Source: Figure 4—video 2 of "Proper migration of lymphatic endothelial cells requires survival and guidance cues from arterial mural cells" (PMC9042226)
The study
The authors film lymphatic endothelial cells (LECs) in the trunk of living, anaesthetised zebrafish embryos, and use cell ablation and inhibitors to test which neighbouring cells and signals influence them.

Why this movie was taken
It is the untreated control (E3 water, the embryo medium) for an experiment in which other embryos receive AMD3100, an inhibitor of the chemokine receptor Cxcr4. The embryo is Tg(fli1a:GFP);Tg(lyve1b:mCherry), raised in PTU from 24 h post fertilization to prevent pigment. fli1a:GFP marks endothelial cells generally; lyve1b:mCherry marks veins and lymphatics. The frames are magenta and white; white is probably lyve1b and magenta fli1a, but the caption does not give the colours. Single panel, trunk overview, confocal time-lapse from 51 h post fertilization. The printed clock runs from 00:00:00 to 13:45:00, apparently hours:minutes:seconds. No scale bar is visible in the frames supplied. The file has many repeated frames (420, about 143 distinct).

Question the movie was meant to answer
Without inhibitor, what do the lyve1b-labelled cells in the trunk do over this period, and where are they relative to the other vessels?

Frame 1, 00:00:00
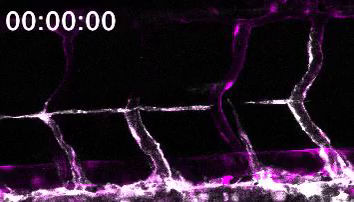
In the zebrafish trunk, the dorsal aorta lies just above the cardinal vein, and intersegmental vessels run up between the muscle blocks to the dorsal longitudinal vessel. Earlier work shows that secondary sprouts from the vein either remodel an intersegmental vessel into a vein or send lymphatic precursors to the horizontal myoseptum. These parachordal LECs later migrate dorsally and ventrally, largely along arterial intersegmental vessels, and build the trunk lymphatics. Arterial Cxcl12 acting on LEC Cxcr4 is a known guidance cue, so this untreated embryo gives the baseline for AMD3100.

Here venous sprouting is well advanced and the parachordal LECs have reached the myoseptum. They form a thin lyve1b-positive strand across the left half, ending near a lyve1b-poor vessel that is probably an arterial intersegmental vessel. Beside that vessel, a slender lyve1b-positive sprout rises from the cardinal vein. On the far side, a tapered process extends from a wide, lyve1b-positive, probably venous vessel but stops short, so the strand is still discontinuous. Two segments to the left, another broad lyve1b-positive stalk reaches the myoseptum; its dorsal continuation is not visible and may be out of the imaged depth. No lyve1b-bright LEC is clearly climbing an artery or lying as a thoracic duct between aorta and vein, although vein brightness could mask one.

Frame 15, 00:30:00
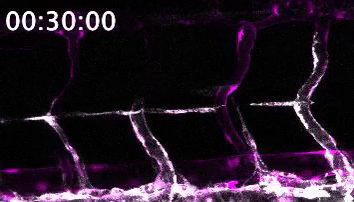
The parachordal LEC strand is closing on the probable arterial intersegmental vessel. Measured against that vessel, because the whole trunk drifts slightly, its thin leading process advances in both 15-minute steps and now overlaps the vessel at the myoseptum. The bright, thicker part behind barely moves, so this looks like a protrusion exploring ahead of the cell body, probably by actin-driven extension. A projection cannot show whether it touches the artery, and Cxcl12 attraction remains a guess.

From the venous side, the facing process lengthens slightly by 15 minutes but is back near its starting length by 30, suggesting a probing, unstable tip. A gap therefore remains between the two sides. The slender sprout beside the artery makes no clear net advance, and no LEC has turned to climb or descend the artery.

A faint stub continues above the broad stalk next to the artery in both frames, favouring an intersegmental vein that leaves the imaged depth.

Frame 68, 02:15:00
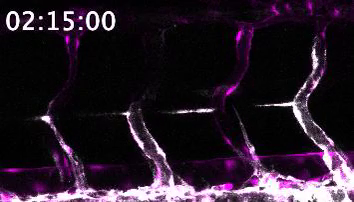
The parachordal LECs make no net progress along the myoseptum, and none climbs or descends an artery. The LEC strand now looks broken up: by 01:00 a gap opens between the bright LEC beside the artery and the broad venous stalk behind it, and from 01:15 the thin link toward the next segment fades. The LEC's leading process has also drawn back from overlapping the artery to its near edge, and stays there, so the earlier approach was a reversible probe rather than a committed crossing.

Thin bridges may have retracted as the LECs separated into individual cells. However, faint dorsal vessel walls appear above the broad stalk over the same period, suggesting a shift in imaged depth that could equally hide them. Those walls strengthen its reading as an intersegmental vein.

The process facing the artery from the venous side thins to a fine taper without bridging the gap, and the slender sprout beside the artery gains no height.

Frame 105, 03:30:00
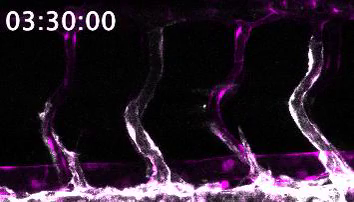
The imaged depth has probably moved away from the parachordal LECs, so their disappearance should not be read as retraction. Strands and processes at the myoseptum fall to about a third or less of their brightness in several segments within the single step to 02:30 and are almost gone by 03:30, while the broad venous stalk holds its brightness and the vessel above it comes into view up to the dorsal longitudinal vessel. That settles the stalk as an intersegmental vein. It also weakens my earlier reading of the breaks in the strand as LEC separation, and of the pullback from the artery as a failed probe.

The slender sprout beside the artery loses more than a third of its visible height, and its upper end may likewise have left the volume. Next to it, lyve1b signal spreads up the lower part of the probable artery from the aorta end. The same happens on a second fli1a-rich, probably arterial vessel in the leftmost segment, which now resolves beside a lyve1b-positive venous stalk. Two segments changing together favours cells newly in view over local venous remodelling, though a venous-derived cell moving along the vessel is not excluded. No LEC can be followed up either artery.

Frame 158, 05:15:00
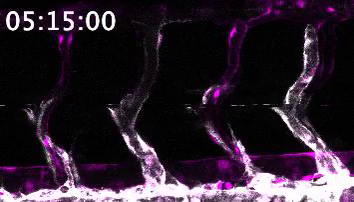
A lyve1b-positive cell, probably a parachordal LEC, is now lying along the artery where it bends at the myoseptum. The artery-side end of the parachordal strand never quite vanished: it remained as a speck just outside this bend, grows a short process by 03:45 to 04:00, and by 04:15 to 04:45 is a slender body curving dorsally along the vessel wall. That continuity favours an LEC turning from the myoseptum onto the artery. The signal grows here while the other segments' myoseptum strands do not return, so local extension is more likely than a general depth shift, though a small tilt remains possible. Cxcl12-Cxcr4 attraction would fit, but nothing here tests it, and the cell has not yet clearly climbed or descended.

The slender sprout below extends only a faint, fluctuating tip, with no lasting gain. The lyve1b signal on the lower artery brightens until about 04:00 and then holds, which makes a passing cell less likely but does not separate remodelling from an overlying cell. In the leftmost segment, lyve1b signal likewise lines the outer side of the bend.

At 05:15 the spurs and breaks at the myoseptum, present in all segments on one line, are a scan discontinuity, not new sprouts.

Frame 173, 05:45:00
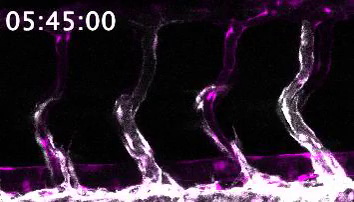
The lyve1b-positive cell at the artery's bend stays on the vessel and now hugs the outside of the curve. With the scan intact again by 05:30, it is a single curved body ending in a ventral point. By 05:45 its lower end is thicker and slightly splayed, as if testing the wall below, but it has not travelled down the artery. Staying there for more than an hour fits stable association better than a passing probe, though a projection cannot prove contact.

Bright lyve1b patches also mark the outer bend in the leftmost segment and on both intersegmental veins. They could be LECs against these vessels or brighter vein wall, and seeing them in several segments weakens my argument that the signal at the artery was purely local; some may be a return of imaged depth. The horizontal strands, however, have not returned.

The slender sprout below keeps a sharp, filopodium-like tip while its body gains no clear height. The lower artery remains lyve1b-positive.

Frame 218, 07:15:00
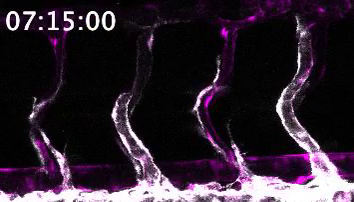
Lyve1b-positive cells, probably parachordal LECs, now extend dorsally along two vessels at once, the first clear climb. On the original artery, the gap between the bend cell and the lyve1b signal on the lower artery closes along the outer wall around 06:00 to 06:15. A dorsal process emerges past the bend by 06:15 to 06:30 and reaches well up beside the artery by 07:15. The bend stays bright, so this is elongation of a cell, or of cells in a chain, rather than a whole body moving away.

In the leftmost segment a fainter lyve1b strand leaves the bend by 06:15 to 06:30 and is roughly halfway up the dorsal part of the fli1a-rich, probably arterial vessel by 07:15. It occupies one side while the other wall stays lyve1b-poor, which fits an LEC beside an artery better than a vessel turning venous. A short dorsal spur also appears at this bend by 06:45.

Stepwise advance in two segments, while the veins show no matching change, favours local growth over returning imaged depth. The start, about 57 h post fertilization, is close to the 60 h reported for this migration (PMC10900589). Following arteries fits Cxcl12-Cxcr4 guidance, but matrix or contact cues would too. The slender sprout keeps its fine tip without clear net gain.

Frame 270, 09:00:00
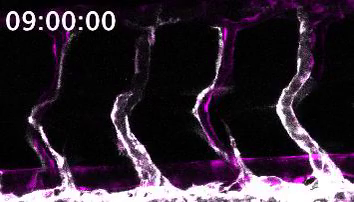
The LECs on both arteries have climbed to the dorsal longitudinal vessel. On the original artery the process thickens, advances in steps and reaches the top by 08:45, about two and a half hours after leaving the bend; a short tip there turns away from the artery. In the leftmost segment the fainter strand covers most of the dorsal vessel by 07:45, brightens, and is near the top by about 08:45. Each strand hugs one side of its vessel throughout, consistent with arterial guidance through Cxcl12-Cxcr4 or contact cues, which this control cannot separate. Both stay continuous with their bright bends, so one long cell or several in a chain could be involved; no nucleus is resolved.

The leftmost venous stalk, which had looked separate from the bend cell, meets it again by 08:30. The climbing cell may thus still be linked to its venous source, or the two may only overlap. The dorsal spur at that bend dwindles.

The slender sprout grows a side filopodium by 07:30 and loses it by 09:00, with little net gain. A thin, faint process also points from the rightmost vein's bend along the myoseptum.

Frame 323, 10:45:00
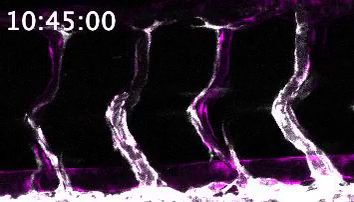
The LEC that climbed the artery is now spreading along the dorsal longitudinal vessel, probably an early step toward the dorsal longitudinal lymphatic. Its turned tip changes little until 09:30, lengthens by 09:45, thickens by 10:15, and by 10:45 has two branches on one side while a second arm points the other way. The arterial strand falls to about half its brightness from 09:30 but stays continuous. In the leftmost segment the dorsal strand dims sharply between 10:00 and 10:15 as a compact lyve1b-bright body gathers at the dorsal junction. The intersegmental vein's walls hold their brightness, so cell material there has probably moved up onto the dorsal vessel. That vein's dorsal junction also brightens, either from an LEC or from vein wall.

The lyve1b strand on the lower artery grows short spurs from 09:45 and by 10:45 forms a small fork near the aorta's upper border. A free, probing end favours an LEC over the remodelling I considered, though whether it descended from the bend or already lay there is not shown. In the leftmost segment a faint fli1a-rich strand of unclear identity crosses the aorta from the matching end toward the vein.

The slender sprout extends side filopodia from 09:15 to 10:00, then loses them. Its tip dips and recovers without clear net gain, so exploration has not become migration.

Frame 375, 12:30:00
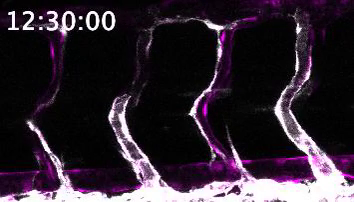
The LEC that climbed the artery has now linked up with a lyve1b-positive cell at the top of the neighbouring intersegmental vein, spanning a whole segment along the dorsal longitudinal vessel. Of its two branches, the upper one nearly meets the neighbour's thin arm at 11:00; by 11:15 the bridge is continuous, thin and slightly looped, while the lower branch has drawn back. From 11:30 through 12:30 it is a smoother, more even strand. Choosing one branch and withdrawing the other suggests that contact stabilises the successful protrusion, and segmental sprouts joining would build the dorsal longitudinal lymphatic. The neighbour could still be vein wall, and neither a junction nor a lumen is resolved. The opposite arm, weaker in lyve1b, does not reach the next vein.

The arterial strand stays continuous and is bright again by 12:30, which argues against lasting dorsal drainage of cell material here. The leftmost dorsal strand, in contrast, stays dim below its bright junction. On the original artery, the ventral tip remains at the aorta's upper border without descending clearly further.

The slender sprout makes a brief side filopodium around 11:30 to 11:45 but still gains no height, so LEC advance is confined to the artery-associated routes and the dorsal vessel.

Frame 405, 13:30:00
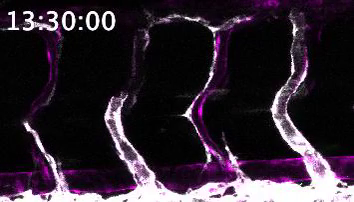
The LECs on the artery keep their connected dorsal route and now probe at three other places. At the myoseptal bend, the blunt corner sharpens into a spike by 13:15 and points away from the artery along the myoseptum at 13:30. This is probably a new protrusion rather than a body leaving the vessel, since the strand above and below stays continuous.

At the ventral end, the tip crosses the aorta's upper border by about 13:00. By 13:15 a tapering filament reaches roughly halfway across the aorta, and a fainter extension runs on toward the cardinal vein, a clear step beyond its earlier stall. It may be heading for the thoracic duct's usual position between aorta and vein, but no cell body has followed.

The bridge to the neighbouring vein's top persists for the whole hour and grows more even, supporting a stable link. The opposite dorsal arm brightens in lyve1b, probably as LEC extends along the existing vessel, yet falls short of the next vein. A small point on that vein's top faces it at 12:30 to 13:15, but no lasting contact follows.

The slender sprout shortens modestly as its fine tip draws back and its lower body becomes jagged, so it is still not migrating dorsally.

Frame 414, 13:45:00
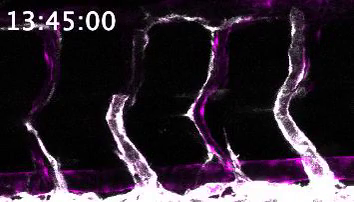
The LEC on the artery is extending its second dorsal arm toward the next intersegmental vein: a hair-thin process now runs ahead of the thicker arm along the dorsal longitudinal vessel, covering more than half of the gap that was left, with no contact at the vein's top. A fine leading process ahead of a sturdier strand resembles how the other arm approached before linking, but a single 15-minute step cannot show that contact will follow.

At the ventral end, the tip curls into a hook and its faint filament now appears to reach across the aorta to the vein's edge. No LEC body has followed, so no thoracic duct is visible. The myoseptal spike persists without lengthening, and the slender sprout's filopodium regains a little height, within its earlier fluctuation.

Over the whole movie, untreated LEC extension mainly follows arteries to the top, clearly in one segment and more faintly in the leftmost, then spreads along the dorsal vessel. That fits arterial Cxcl12-Cxcr4 guidance, but only the comparison with AMD3100 can test it.

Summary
In the zebrafish trunk, secondary sprouts from the cardinal vein supply parachordal LECs to the horizontal myoseptum. From other work, these LECs then use arterial intersegmental vessels as routes, guided partly by arterial Cxcl12 acting on Cxcr4 (reviewed in PMC6881116).

Here, LECs already form strands at the myoseptum at 00:00. These fade abruptly at 02:30 and are almost gone by 03:30, probably because the imaged depth shifted. The artery-side tip of one strand stays visible, and from 03:45 to 04:00 it grows into a lyve1b-positive cell, probably an LEC, against the artery's myoseptal bend. It meets lyve1b signal already on the lower artery by 06:15, extends dorsally from about 06:15 to 06:30, and reaches the dorsal longitudinal vessel by 08:45. In the leftmost segment a fainter strand climbs a second, probably arterial vessel over the same hours, and a compact bright body gathers at its top by 10:15. From the first artery, arms spread both ways along the dorsal vessel. One links with a lyve1b-positive cell above the neighbouring vein by 11:15 and evens out from 11:30; the other is still short of the next vein at 13:45. This probably begins the dorsal longitudinal lymphatic. The ventral end forks at the aorta's upper border by 10:45 and from 13:00 sends a faint filament across the aorta, but no thoracic duct is visible. A slender venous sprout beside the artery makes no lasting advance.

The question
The movie answers it partly. Without inhibitor, lyve1b-positive cells begin at the myoseptum (00:00), extend beside lyve1b-poor, probable arteries (06:15 to 08:45), branch along the dorsal longitudinal vessel (09:45 to 10:45), then span a segment (11:15 to 13:45). The alignment is clear in one segment. In the leftmost it is fainter, but the strand keeps to one side of a fli1a-rich vessel as its tip rises stepwise, which favours an LEC over a remodelling vein without excluding it. The depth shift obscures much of the myoseptal behaviour, and a projection cannot prove contact. The role of Cxcr4 needs the AMD3100 comparison. In the companion AMD3100 overview, myoseptal strands stay bright to 13:45 and climbing along the fli1a-rich vessels starts later, from about 08:00 and 10:30. That is one embryo each, and because depth probably removed the strands here, their persistence cannot be compared directly.

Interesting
1. The slender sprout almost reaches the myoseptum in the first two hours, loses more than a third of its visible height as the depth shifts, and then makes no net gain from 03:30 to 13:45 while repeatedly making filopodia. It may lack LEC identity, adhesion or the right signals, so proximity to an artery may not suffice. The lack of advance is only moderately certain, since its tip could lie outside the volume. Deeper stacks with a Prox1 reporter, followed for longer, would test this.

2. The dorsal link forms from arms on both sides. The LEC offers two branches at 10:45; the upper one bridges the gap by 11:15 while the lower one withdraws, and the strand is smoother by 11:30. LECs may recognise each other through filopodia before building junctions, and contact may decide which branch survives. The timing is fairly certain, the mechanism a guess. VE-cadherin and F-actin reporters, or ablating one arm, would test it.

3. The intersegmental vein next to the artery, on its left, is lyve1b-rich below the myoseptum but weak above at 07:15 to 13:45. Its dorsal wall may retain primary-sprout, arterial-derived cells. Confidence is low, because depth affects brightness. Photoconverting cardinal vein cells before sprouting, with full-depth imaging, would show which parts they form.

